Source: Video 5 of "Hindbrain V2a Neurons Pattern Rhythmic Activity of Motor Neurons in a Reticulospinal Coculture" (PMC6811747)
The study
The authors use cell sorting to purify two excitatory mouse neuron types, HB9+ spinal motor neurons (from HB9:GFP embryonic stem cells) and Chx10+ hindbrain V2a neurons (from E12.5 Chx10:CFP embryos), grow them alone or together on a layer of mouse cortical astrocytes, and record their activity.

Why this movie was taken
It gives single-cell views of spontaneous activity in the coculture, with no drug mentioned. Greyscale is the calcium dye Rhodamine3 (Rhod-3 AM; brighter when calcium rises), which is not restricted to neurons. GFP and CFP are not shown; they were used to identify the cells. The green box is the measured region of an HB9+ neuron, the cyan box that of a Chx10+ neuron. Single panel, widefield fluorescence, room temperature. Each pixel's minimum over the recording was subtracted and contrast adjusted. Covers 40–80 s of an 80 s recording (401 frames, so about 0.1 s apart). No scale bar or clock; culture age not stated.

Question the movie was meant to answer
Does calcium change in the two marked neurons and around them, when, and how do the timings in the two boxes compare?

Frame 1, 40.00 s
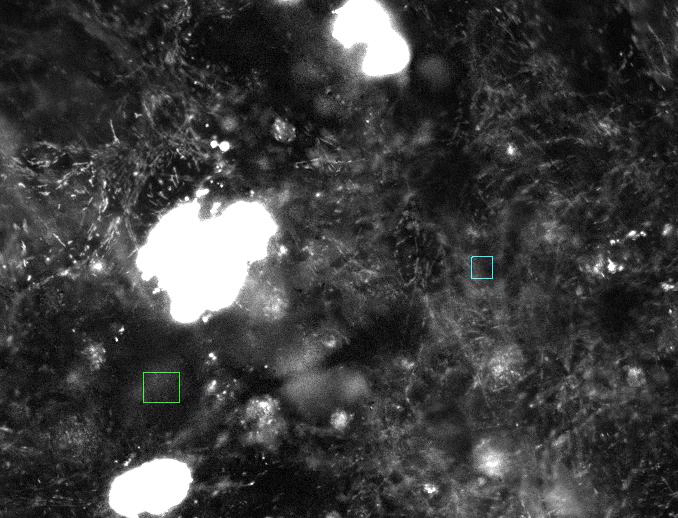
This coculture is a small excitatory network on living glia: HB9+ spinal motor neurons and Chx10+ hindbrain V2a neurons growing over cortical astrocytes. V2a neurons release glutamate; motor neurons release acetylcholine and, onto one another in mouse spinal cord, glutamate (PMC5851534). Either type can therefore excite its neighbours, with no purified inhibitory population to curb them. When a neuron fires, voltage-gated channels admit calcium, which Rhod-3 reports; a burst of spikes sums into one fast rise that pumps and buffers clear more slowly. Astrocytes load the dye too, but in other cultures they usually signal over seconds, by releasing calcium from internal stores. The recording asks whether the two marked neurons become active, and whether together.

At this moment neither marked neuron stands out: each box is about as dark as its surroundings, without the glow expected of a cell in mid-burst. Short bright threads and grains in the surrounding layer are probably dye held in mitochondria and other organelles, mostly of astrocytes. The saturated masses are probably cell clumps or dying, calcium-overloaded cells. Because each pixel's minimum was removed, brightness means change from that pixel's own minimum, which could include bleaching or movement, rather than absolute calcium. One frame cannot show whether anything is firing.

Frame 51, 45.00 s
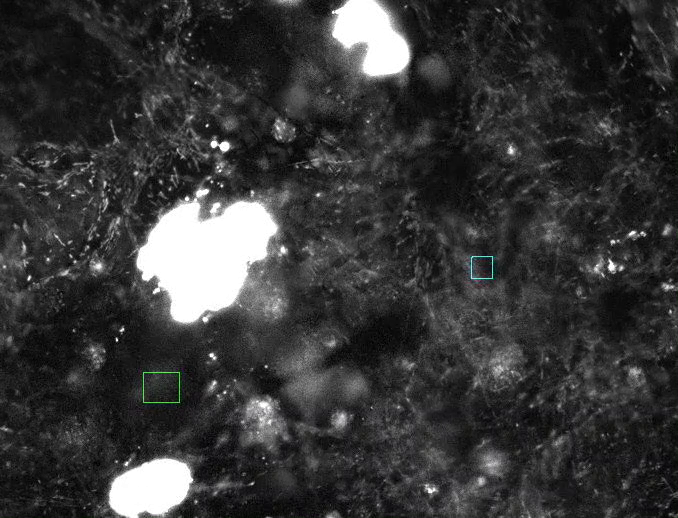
A few cells are clearing calcium from rises that began before this clip, while small groups of unmarked neurites already fire on their own. Two neighbouring cells toward the lower right start bright, lose much of their signal in the first three seconds and then fade more slowly; a diffuse patch at the left edge also falls. Such a decay fits pumps and exchangers removing calcium after its entry has stopped. Bleaching could add to the general dimming, but the granular cell beside the HB9+ neuron barely changes, so bleaching alone is unlikely.

A fine arbor of parallel, axon-like branches, running from the left edge past the HB9+ neuron, flashes at about 40.5 and 41.5 s, and a separate mesh of fine processes with a rounded cell farther to the lower right flickers at 41.8–42 s. Each lights within a few tenths of a second, as spikes in single neurons or small groups would.

Neither marked neuron joins. Their boxes drift down only slowly, with the rest of the field, and do not share the fast decay of the bright cells, so those cells need not be the tail of a network burst.

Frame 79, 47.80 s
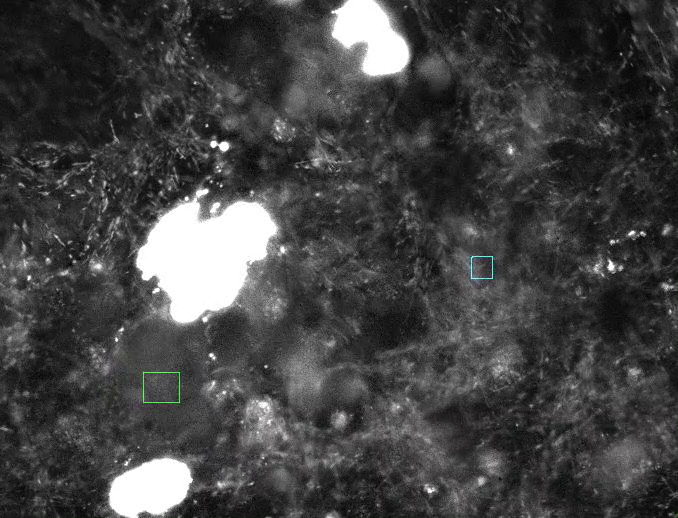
A network burst has just begun, after a pause in which only part of the culture was active. At about 45.2 s the axon-like arbor beside the HB9+ neuron flashed again, with a diffuse cell in the upper right close behind, and neither marked neuron followed. From about 45.7 s a broad cell in the upper centre started a slow rise, probably an astrocyte releasing stored calcium.

The burst itself starts in neurites. Fine processes in the upper right and lower centre brighten from 47.0 s, and a rounded cell at lower right, distinct from the ones seen clearing calcium at the start, rises from 47.3 s. The HB9+ neuron is flat until 47.4 s, when its whole rounded body jumps within 0.1 s and climbs on in steps. Calcium entry at a soma about 0.4 s after the first neurites fits excitation passing through synapses, and is much too fast for an astrocyte wave.

The Chx10+ neuron's box creeps up with its surroundings from about 47.2 s, then jumps by roughly twice as much as they do at 47.6 s. A response there is likely, though out-of-focus light contributes. That jump follows the HB9+ one by 0.2 s, too little at this sampling, and with the earlier creep, to name a leader.

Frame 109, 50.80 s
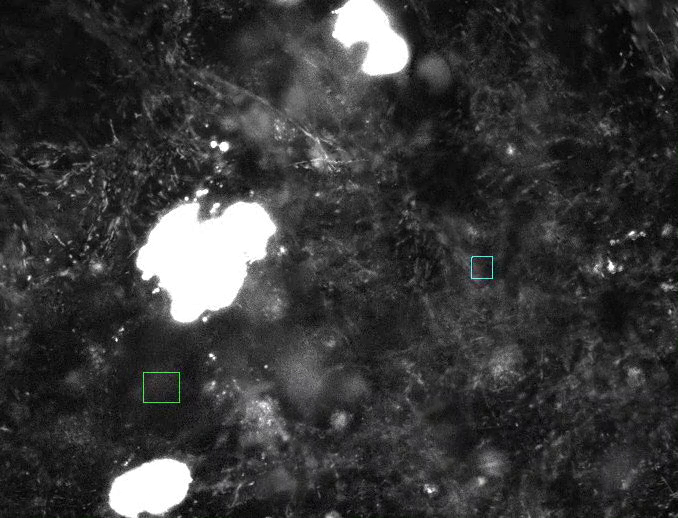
The network burst peaks and dies away, and the HB9+ neuron's calcium shows that its firing came in separate steps. Its body peaks at 48.0 s, sags for 0.3 s, jumps again at 48.4 s and then falls, half gone by about 49.0 s and back near its earlier level by 50.8 s. A fresh jump on a falling signal fits another spike or short group of spikes entering before pumps had cleared the last.

The Chx10+ neuron's box peaks at the same time, at nearly twice its pre-burst level, and rises somewhat more than its immediate surroundings. It clears more slowly than the HB9+ neuron, with half gone by 49.3 s. Joint participation is likely, but stray light is not excluded and no lead is visible. The lower-right cell peaks later, near 48.7 s, and clears more slowly still, so cells differ in how long calcium entry lasts or how fast they remove it.

The slow cell in the upper centre runs the other way. Its branched processes brightened further during the burst and keep rising as the burst decays. Since this rise began more than a second before the burst, the burst did not start it, though released transmitter may have added to it. Its course favours an astrocyte over a late-firing neurite.

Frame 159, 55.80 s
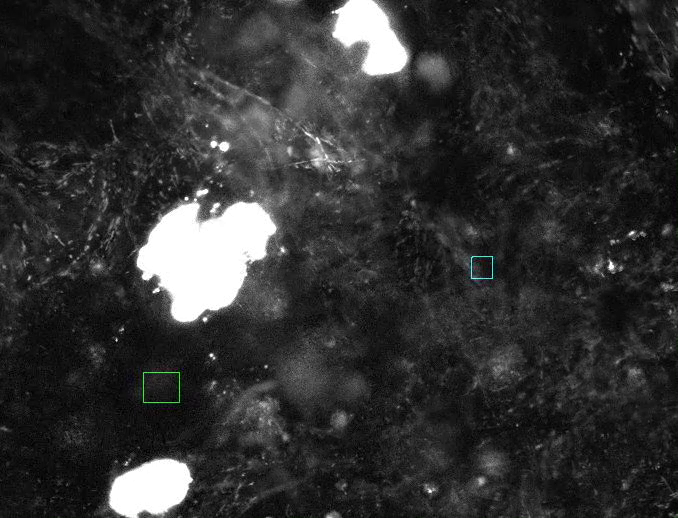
The marked neurons are between bursts while slower, probably glial signals carry on. No widespread calcium rise appears in these five seconds. Both marked neurons stay dim and the general glow keeps sinking, as expected when cells pump out the last calcium and the network recovers, perhaps by refilling vesicles or through lasting afterhyperpolarisation. The culture is not silent, however: the axon-like arbor beside the HB9+ neuron flashes once more at about 52.4 s, and the HB9+ neuron does not follow.

The branched end of the upper-centre process brightens until about 54 s and then stays bright to 55.8 s, far outlasting the burst. A second part of the same region, lower and nearer the large clump, rises gradually from about 51.5 s. A curved process beside the HB9+ neuron, toward the large diffuse cell, stays bright while blurred cells around it fade, which makes it stand out; its own rise was under way by 44–45 s. Such slow, sustained signals confined to single cells favour astrocytes releasing calcium from internal stores. As at least two of them began before the burst, they need not be answers to it, although transmitter may have prolonged them.

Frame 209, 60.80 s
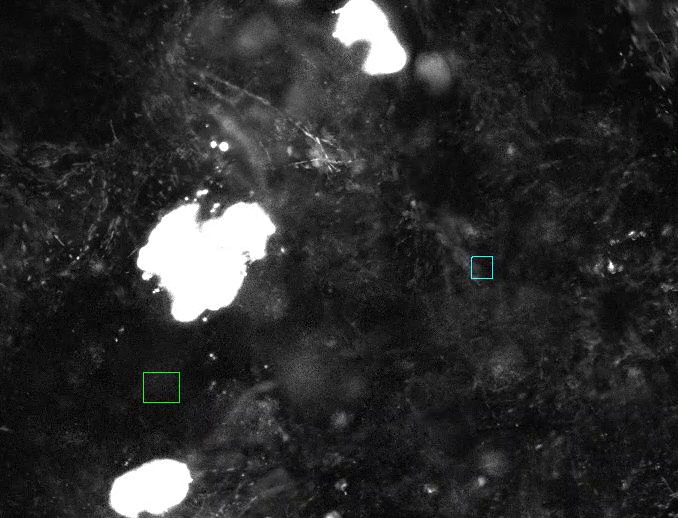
The HB9+ neuron fires alone between network bursts, twice in this interval. At 57.0 and again at 59.5 s calcium rises through its whole rounded body within 0.2 s, to almost the same height each time, about a quarter of its rise in the first burst, and half is cleared in roughly half a second. A tapering process leaving the body brightens with it, so this is the neuron's own signal rather than stray light. The equal size suggests a single spike or a short, fixed group of spikes.

The Chx10+ neuron shows no matching rise at either time, and the network does not ignite. Activity in this one motor neuron is therefore not always enough to recruit the culture.

The axon-like arbor beside the HB9+ neuron flashes at about 56.8 and 59.0 s, shortly before each event. It might excite the neuron, but its earlier flashes were not followed in this way, so chance is possible.

Slow signals continue in probable astrocytes. The broad, curved process between the upper-centre cell and the large clump reaches its peak near 58 s, after rising since about 51.5 s, and the upper-centre cell starts to fade. An angular cell near the bottom edge begins a slow rise at about 58.5 s, with no burst to trigger it.

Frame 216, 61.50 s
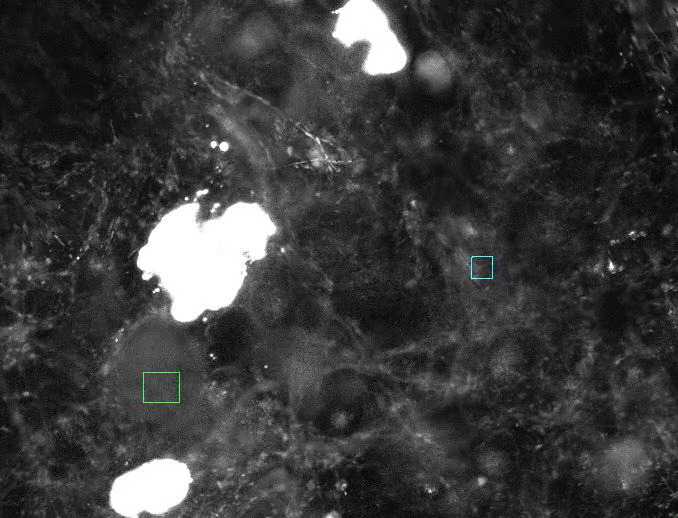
A second network burst has begun, nearly 14 seconds after the first, and it recruits the culture in much the same order. Fine processes in the upper right and lower centre brighten first, from about 60.7–60.8 s, while the HB9+ neuron is still dark. At 61.0 s the HB9+ body jumps, again by about the size of one of its solitary events, and it keeps climbing in steps. The left edge and the lower-right rounded cell rise from about the same moment. Early neurites followed by cell bodies strengthen the case for bursts carried by mutual excitation. The pause probably reflects recovery of vesicles or excitability until chance firing can reignite the network.

The Chx10+ neuron's box also jumps at 61.0 s, by about twice as much as its immediate surroundings, and has doubled by 61.5 s. Both neurons probably take part. Their jumps fall in the same frame, but the video refreshes its whole picture there, so a lag of 0.1–0.2 s could be hidden.

The branched process in the upper centre changes little, so its slow signal still looks separate from the burst. A few rounded areas stay dark, perhaps cells that do not join or hold little dye.

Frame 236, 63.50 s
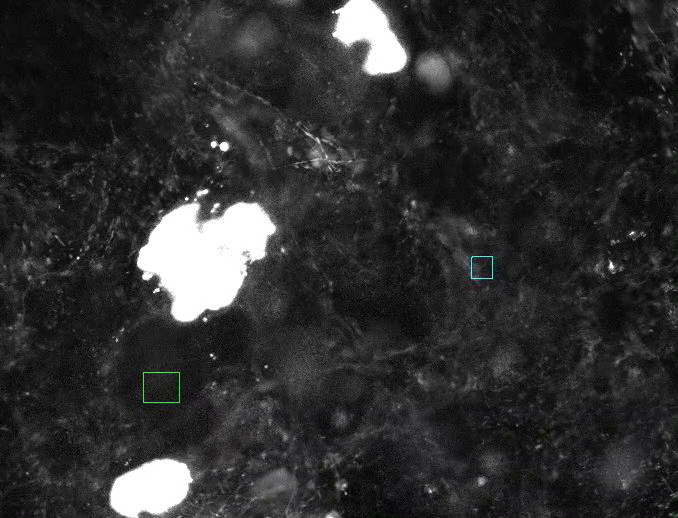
The second network burst peaks and ends here on nearly the same schedule as the first. Calcium in the HB9+ neuron is highest near 61.7–61.8 s, about 0.8 s after its onset, has clearly fallen by 62.2 s and is close to its minimum by 63.5 s. The left edge and the fine processes fade with it, as expected when a brief volley stops and calcium is cleared. The lower-right cell again outlasts the HB9+ neuron, staying bright until about 62.5 s, so slower clearance or longer firing looks like a repeatable property of that cell.

The Chx10+ neuron's box peaks in the same 0.1–0.2 s, at more than twice its pre-burst level, and again rises more than its immediate surroundings while clearing more slowly than the HB9+ neuron. Joint activity is likely, though stray light still contributes, and no lead is visible.

The angular cell near the bottom edge reaches its peak with the burst and then stays bright as the burst decays. It had been rising slowly for more than two seconds before the burst, so the burst did not start its signal, though it probably added to it. This is probably an astrocyte, though a slow neuron is possible.

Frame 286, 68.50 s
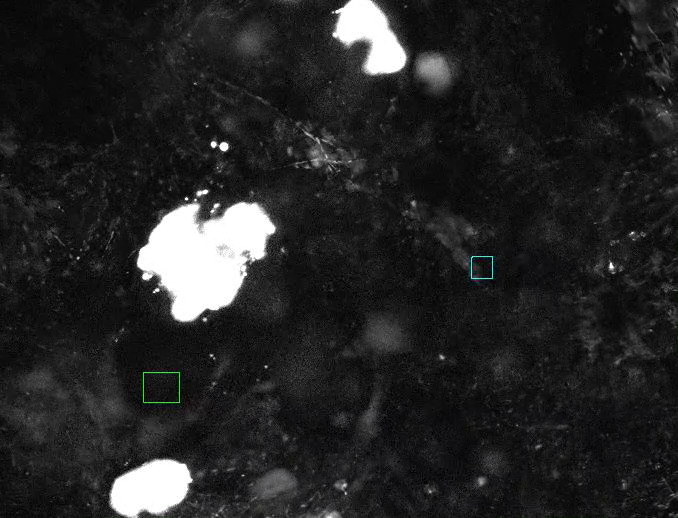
The HB9+ neuron again fires alone, at 65.9 s, while slow calcium signals, probably astrocytic, spread to new places. Its whole rounded body and the tapering process leaving it brighten within 0.1–0.2 s, to the same height as in its two earlier solitary events, and half the rise is cleared in about half a second. This repeat supports a single spike or fixed short group of spikes. The Chx10+ neuron shows no matching rise, no network burst follows, and the neighbouring axon-like arbor does not flash first this time, so the event needs no input from it. The lower-right cell has finished clearing by about 66 s.

In the lower centre, a rounded patch and a tapering process below it become distinct from about 65 s and persist. From about 66 s, a broad, diffuse area left of and below the HB9+ neuron brightens gradually, and by 68.5 s it borders the neuron's dark, rounded body. This probably reflects store release in astrocytes beside or beneath the neuron.

These rises begin about four to five seconds after burst onset. A delayed response to transmitter is possible, but other slow rises in this culture began before a burst, so spontaneous activity is equally plausible. The angular cell near the bottom edge is still bright, favouring the astrocyte reading.

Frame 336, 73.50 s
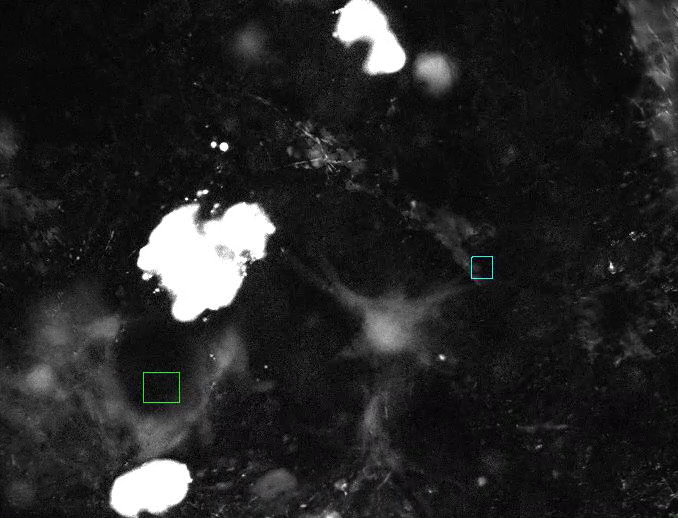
Astrocyte calcium signalling now dominates, with the marked neurons quiet. The patch in the lower centre proves to be the body of a star-shaped cell: its centre brightens strongly from about 69 s, and the signal then reaches farther along its arms until 73.5 s, toward the large clump and close to the Chx10+ neuron. This shape and seconds-long outward spread strongly favour an astrocyte, with calcium release probably recruiting neighbouring stores, over a slow multipolar neuron.

Around the HB9+ neuron, the diffuse signal strengthens and curves beneath and up its far side, outlining the cell body, which stays dark. Surrounding glia are therefore active without a matching rise in the neuron. The Chx10+ neuron also shows no distinct change.

Neuronal activity continues outside the marked cells: the axon-like arbor beside the HB9+ neuron flashes at about 71 s, with no response in either box. A diffuse area in the upper right corner rises steadily from about 71 s, and another at the left edge starts near 73.5 s. Both take seconds, stay local and have no fast onset, so they look like further astrocytes rather than a third burst.

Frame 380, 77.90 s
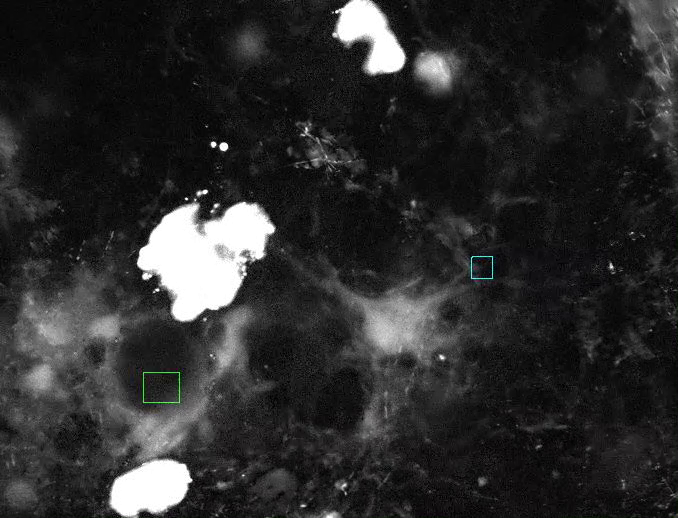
A third network burst is starting, nearly 17 seconds after the second, so the rhythm is irregular, as expected if chance firing reignites a recovered network. Fine processes in the upper right and lower centre again lead, from about 77.6 s, and the lower-right rounded cell rises from 77.8 s. The HB9+ neuron, dark since its solitary event, makes its first jump at 77.9 s. The Chx10+ neuron's box has begun to creep up with its surroundings, so stray light remains possible there and no order between the two can be read.

Before that, the network stayed between bursts, apart from one more flash of the axon-like arbor at about 75.6 s that neither marked neuron followed. The star-shaped astrocyte brightened and broadened around its body, and the glia bordering the HB9+ neuron strengthened while the neuron stayed dark. The band leading to the Chx10+ neuron and the angular cell near the bottom edge faded, so individual astrocytes finish separately. Several rounded areas stay dark, perhaps cells not joining.

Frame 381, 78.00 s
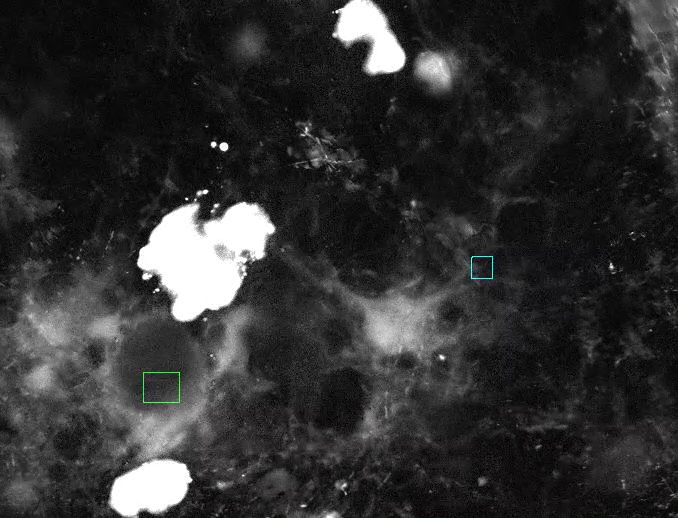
The third network burst is now under way, and the HB9+ neuron is joining it. In this single 0.1 s step, calcium signal rises evenly across its whole rounded body, by more than in any of its solitary events, continuing the jump that began one frame earlier; fine processes and diffuse signal across the lower centre lift too. A rise this fast fits calcium entering through voltage-gated channels as the cell fires. The star-shaped astrocyte barely changes and the bordering glia rise less than the neuron, so slow store release is not the likely source, though out-of-focus light from active neighbours may contribute.

The Chx10+ neuron's box also rises in this step, slightly more than its immediate surroundings. The HB9+ neuron's first jump came one frame before, but a weaker or more blurred signal could hide a simultaneous Chx10+ response, so this does not establish a lead. The rounded area in the lower centre and another just above the Chx10+ neuron stay comparatively dark, again perhaps cells not joining or holding little dye.

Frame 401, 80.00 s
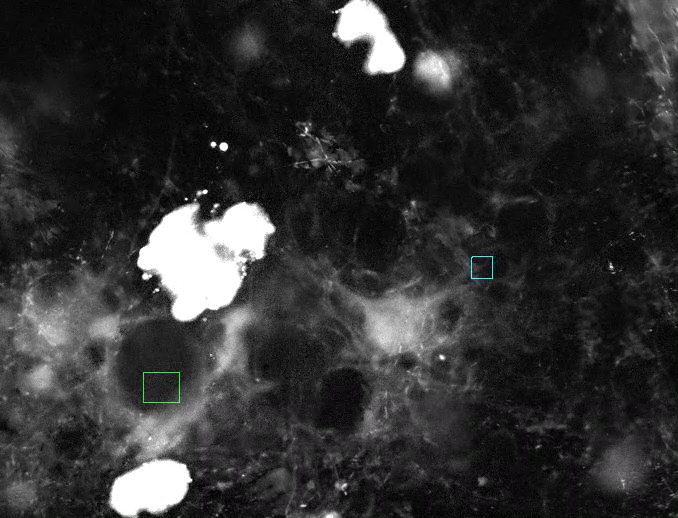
The third network burst peaks and fades as the recording ends, following much the same course as the first two. Calcium in the HB9+ neuron climbs in steps, with a last jump at 78.4 s that brings it to its peak, and then falls; half has gone by 79.4 s and roughly a third of the rise remains at 80.0 s, so clearance is cut off by the end of the clip. Fine processes between the large clump and the star-shaped astrocyte, and others in the upper right, stand out around 78.3–78.7 s and then dim, as expected when firing stops and pumps clear the calcium. The lower-right cell, which began to rise about 0.1 s before the HB9+ neuron, climbs longer, peaks only near 79 s and is still bright at 79.7 s, repeating its slower course for a third time.

The star-shaped astrocyte and the glia bordering the HB9+ neuron stay bright throughout, so their slow signal continues independently of the neuronal decay.

The Chx10+ neuron's box peaks near 78.5 s, at more than twice its pre-burst level, then falls faster than its immediate surroundings, where the astrocyte's arm contributes. Across all three bursts, shared participation is therefore likely, but stray light leaves some doubt and neither neuron can be named as leader.

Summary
Excitatory neurons and astrocytes share this culture and signal on several timescales. Three network bursts begin in fine neurites at about 47.0, 60.7 and 77.6 s, and reach the HB9+ neuron 0.3–0.4 s later. The HB9+ signal peaks at 48.0, 61.7 and 78.4 s and is half cleared within about a second, as expected if neurons fire brief volleys through mutual excitation and pumps then clear the calcium. The unequal pauses, about 14 and 17 s, probably reflect recovery followed by chance reignition. In other spinal cultures, blocking AMPA receptors abolishes such bursts and leaves asynchronous firing (PMC7198714).

Between bursts the culture is not silent. The HB9+ neuron fires alone at 57.0, 59.5 and 65.9 s, and a fine, axon-like arbor beside it flashes at least seven times.

Probable astrocytes signal over many seconds. An upper-centre cell brightens from about 45.7 s, an angular cell from about 58.5 s, a star-shaped cell from about 65 s, extending along its arms by 73.5 s, and cells bordering the HB9+ neuron from about 66 s. These slow rises outlast the bursts and probably come from internal stores; the first two began before a burst.

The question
Calcium changes in both boxes and around them. The HB9+ neuron rises in all three bursts, from 47.4, 61.0 and 77.9 s, and also alone at 57.0, 59.5 and 65.9 s, when its body and a process light up without a Chx10+ rise. The Chx10+ box roughly doubles in every burst, rising somewhat more than its immediate surroundings, with distinct jumps at 47.6, 61.0 and 78.0 s; joint activity in the bursts is therefore likely, but stray light prevents a firm claim. Half-maximum times in the two boxes agree within 0.1 s, the sampling limit. The HB9+ jump comes 0–0.2 s earlier, but the Chx10+ box creeps up with its surroundings beforehand, so no lead can be named. The marked neurons are thus coupled in bursts but not in the HB9+ neuron's solitary events.

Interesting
1. The three solitary HB9+ events are almost identical in size, about a quarter of the first burst's rise, and the bursts climb in steps of similar size. Each step may be one spike or a fixed short group. The events are certain; the spike count is a guess. Patch recording during faster imaging would test it. The arbor flashed shortly before two events but not the third, and often without one, so an input from it is unproven.

2. The lower-right rounded cell starts to rise with or just before the HB9+ neuron in every burst, yet peaks 0.5–0.7 s later and stays bright longer. It may fire longer or buffer calcium differently. The longer signal is fairly certain; its cause is unknown. Patch recording, then staining for cell type, would distinguish these.

3. Slow glial rises have no fixed timing relative to bursts: some precede them, others begin four seconds or more after. Most may be spontaneous, with transmitter adding to them. Confidence is moderate for astrocyte identity and low for any causal link. Tetrodotoxin or metabotropic receptor blockers, with an astrocyte-restricted indicator, would separate driven from spontaneous signals.

4. Several rounded areas stay comparatively dark during bursts, including one in the lower centre. They could be silent neurons, poorly loaded cells or cell-free gaps. High potassium at the end of recording, plus neuronal and nuclear stains, would test this.

